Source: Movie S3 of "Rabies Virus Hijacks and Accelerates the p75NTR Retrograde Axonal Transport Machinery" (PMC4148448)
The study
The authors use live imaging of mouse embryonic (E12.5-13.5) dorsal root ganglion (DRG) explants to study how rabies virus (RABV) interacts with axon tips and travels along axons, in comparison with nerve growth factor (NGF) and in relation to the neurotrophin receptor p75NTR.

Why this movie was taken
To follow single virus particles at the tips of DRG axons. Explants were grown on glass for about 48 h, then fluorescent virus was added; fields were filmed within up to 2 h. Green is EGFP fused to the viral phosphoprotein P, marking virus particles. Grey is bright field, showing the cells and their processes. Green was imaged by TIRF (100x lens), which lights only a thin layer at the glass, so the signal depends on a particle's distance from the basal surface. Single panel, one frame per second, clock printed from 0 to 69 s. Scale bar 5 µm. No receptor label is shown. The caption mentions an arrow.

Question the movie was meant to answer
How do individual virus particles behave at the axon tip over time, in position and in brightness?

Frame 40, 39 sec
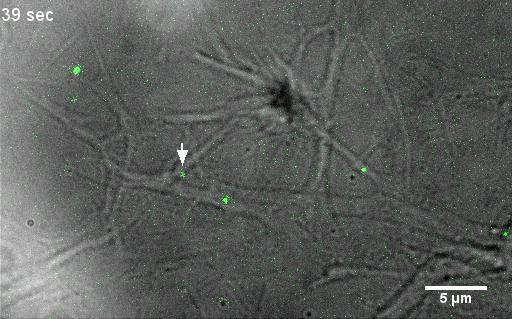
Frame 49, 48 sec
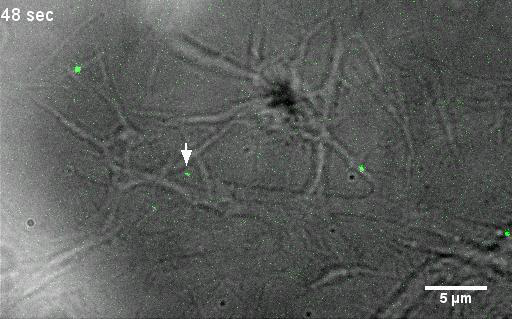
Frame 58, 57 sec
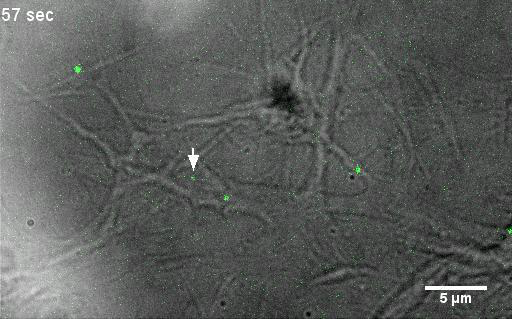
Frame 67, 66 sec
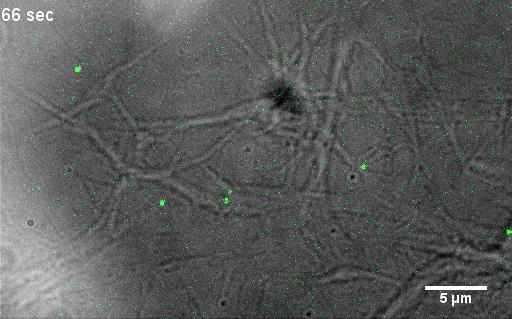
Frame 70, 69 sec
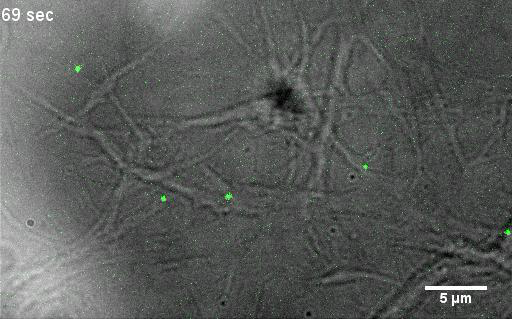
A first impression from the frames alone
The arrowed virion may not be lost: faint spots form a one-way path along the second arm at several times its earlier speed. Seen: the arrowed virion shows weakly at 57 and 59 s, then is dark at its site. A spot near noise level lies toward the second arm at 61 s, a clearer one lies closer to the bundle at 62-63 s, a brighter one beside the bundle virion at 66 s, and a trace slightly further on at 67 s. Read from the sheets, each lies further along the same direction, about 3-4 µm in 8 s, or roughly 0.4-0.5 µm/s. The earlier creep was about 0.06 µm/s. Known: rabies moving along peripheral axons averages about 1 µm/s, and viruses on actin protrusions about 2 µm/min, so this lies between the two. Inference: a slowly creeping virion may have switched to faster travel on a neighbouring process, out of the lit layer for much of the way. The disappearance would then be a departure rather than uptake in place. The gaps and weak signal leave identity open.

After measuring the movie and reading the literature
Faint spot moves soma-ward after rabies particle fades
In one movie, three seconds after the one arrowed rabies particle fades at a nerve tip, a faint spot about 2 µm away steps towards the cell body within the same growth cone, so the particle may have moved on rather than ended there, but the gap leaves it about even whether it is the same particle.

Missing first: nothing here tracks the virion through the gap, and the replicate test failed. In Movie S5 no track ending (0 of 9) had a nearby reappearance, but chains injected at this event's brightness were recovered 0 of 60 times. Repetition is therefore untestable. Everything below rests on one virion in one movie.

The fade is real. The arrowed virion creeps at about 0.06 µm/s, dims from about 52 s, returns briefly at 57 and 59 s, and its site stays dark from 60 s. That fits the authors' definition of internalisation.

A spot then appears about 2 µm away. It is firm at 62, 63 and 66 s. The 61 and 64 s positions are noise level, 65 s is empty, and 67 s is only a shoulder on the neighbouring virion. Three such spots on one heading followed 16 of 19,087 random anchors. A linker finds the run at every threshold from 6 to 11; it is the only directed run at 8-11, but one of two or three at 6-7. On firm spots the speed is 0.32 µm/s. The first reader's 0.4-0.5 µm/s assumes it is the arrowed virion across an unseen 1.9 µm leap.

Figure 3A corrects the geometry. It is this field mirrored (1.6-2.6 pixels against about 200). It puts the soma to the right of the movie and outlines one growth cone around the virion and all late spots. The motion is soma-ward within one growth cone, as the authors drew it, not along a neighbouring process.

Whose spot is it? For the arrowed virion: timing, place and direction. The speed is below the paper's 0.49 µm/s for virus without p75NTR, though tracks above 0.2 were accepted. Arm motion is too slow to carry it. Against: isolated one-frame flashes occur elsewhere in the field (4), so the 66 s spot could be one, and at 55 s, before the virion was lost, the signal at (222,188) beside the path was its highest in 40-69 s. I put identity at about 50%, an independent virion at about 35%, unrelated pieces at 10-15%.

Mechanism is untested. Surface drift and an endosome on microtubules would look alike, and uptake does not exclude departure.

The paper reports the fade, and axonal transport separately; I found no mention or plot of this path. Slow surface motion then faster inward motion is known for rabies in Vero cells. What remains is a caution from one case: fading in TIRF at one site may not separate uptake from lateral departure.

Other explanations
1. Independent virion landing or rising into view beside the second arm (about 35%). For: new particles do appear (lower-left virion at about 46 s; four isolated flashes); 55 s signal near the path before the arrowed virion was lost; about 3 s unlinked. Against: needs coincidence in time, place and direction (0.08-0.6% by field-wide null, which understates landing on a growth cone).
2. Unrelated pieces: noise or compression at 62-63 s plus a passing flash at 66 s (about 10-15%). For: two further blips (9.5, 13.2) near the path at 63 s; faint amplitude. Against: run is found at every threshold 6-11.
3. Carried by the moving arm. For: edge features at y=176 move right at about 0.06 µm/s, like the creep. Against: 59-67 s edge motion is at most 0.07 µm/s in any row; edge trace is low-contrast and rows disagree in sign.
4. Bundle virion splitting or jitter. Against: both spots resolved at 62, 63 and 66 s; bundle net motion 0.23 µm over 50-69 s.
5. Virion internalised in place, as the authors' definition would score it: compatible with 1 and 2.

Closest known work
Nearest: PMC4148448 (source; passages and Figs 3, 4, S2 opened): same virus and cells, surface travel then fading, and separately axonal transport. Left as new: a possible link between the two in one virion, n = 1, unproven.
PMC4493577 (opened): RABV vaccine strain in Vero cells, filopodial surfing, uptake, then microtubule-dependent motion up to about 0.2 µm/s; same order of events, different cell, not TIRF.
PMC4963122 (opened, passages): VSV with RABV G in DRG and spinal neurons, clathrin uptake and endosomal retrograde transport; growth-cone transition of one virion not found in passages read.
PMC6070286 (opened, passages): virulent RABV in axons, 1.0 µm/s; faster, in shafts.
PMC2518865 (opened, passages): HPV on HeLa protrusions at 2.2 µm/min (0.04 µm/s), matching actin flow; like the creep, far slower than the late spots.

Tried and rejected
S5 as a negative control: withdrawn after spike-in showed 0 of 60 recovery at the threshold used. First S5 tracking on raw red gave 313 spots per frame from p75 bleed, discarded. 61-62-63 s chain alone: one other such triple arose near another virion. Claims from 61 and 64 s dropped. Arm sweeping the particle along: too slow. 'Neighbouring process': not supported after Fig 3A registration. S4: too crowded. Uniqueness of the run at all thresholds: not true at 6 and 7.

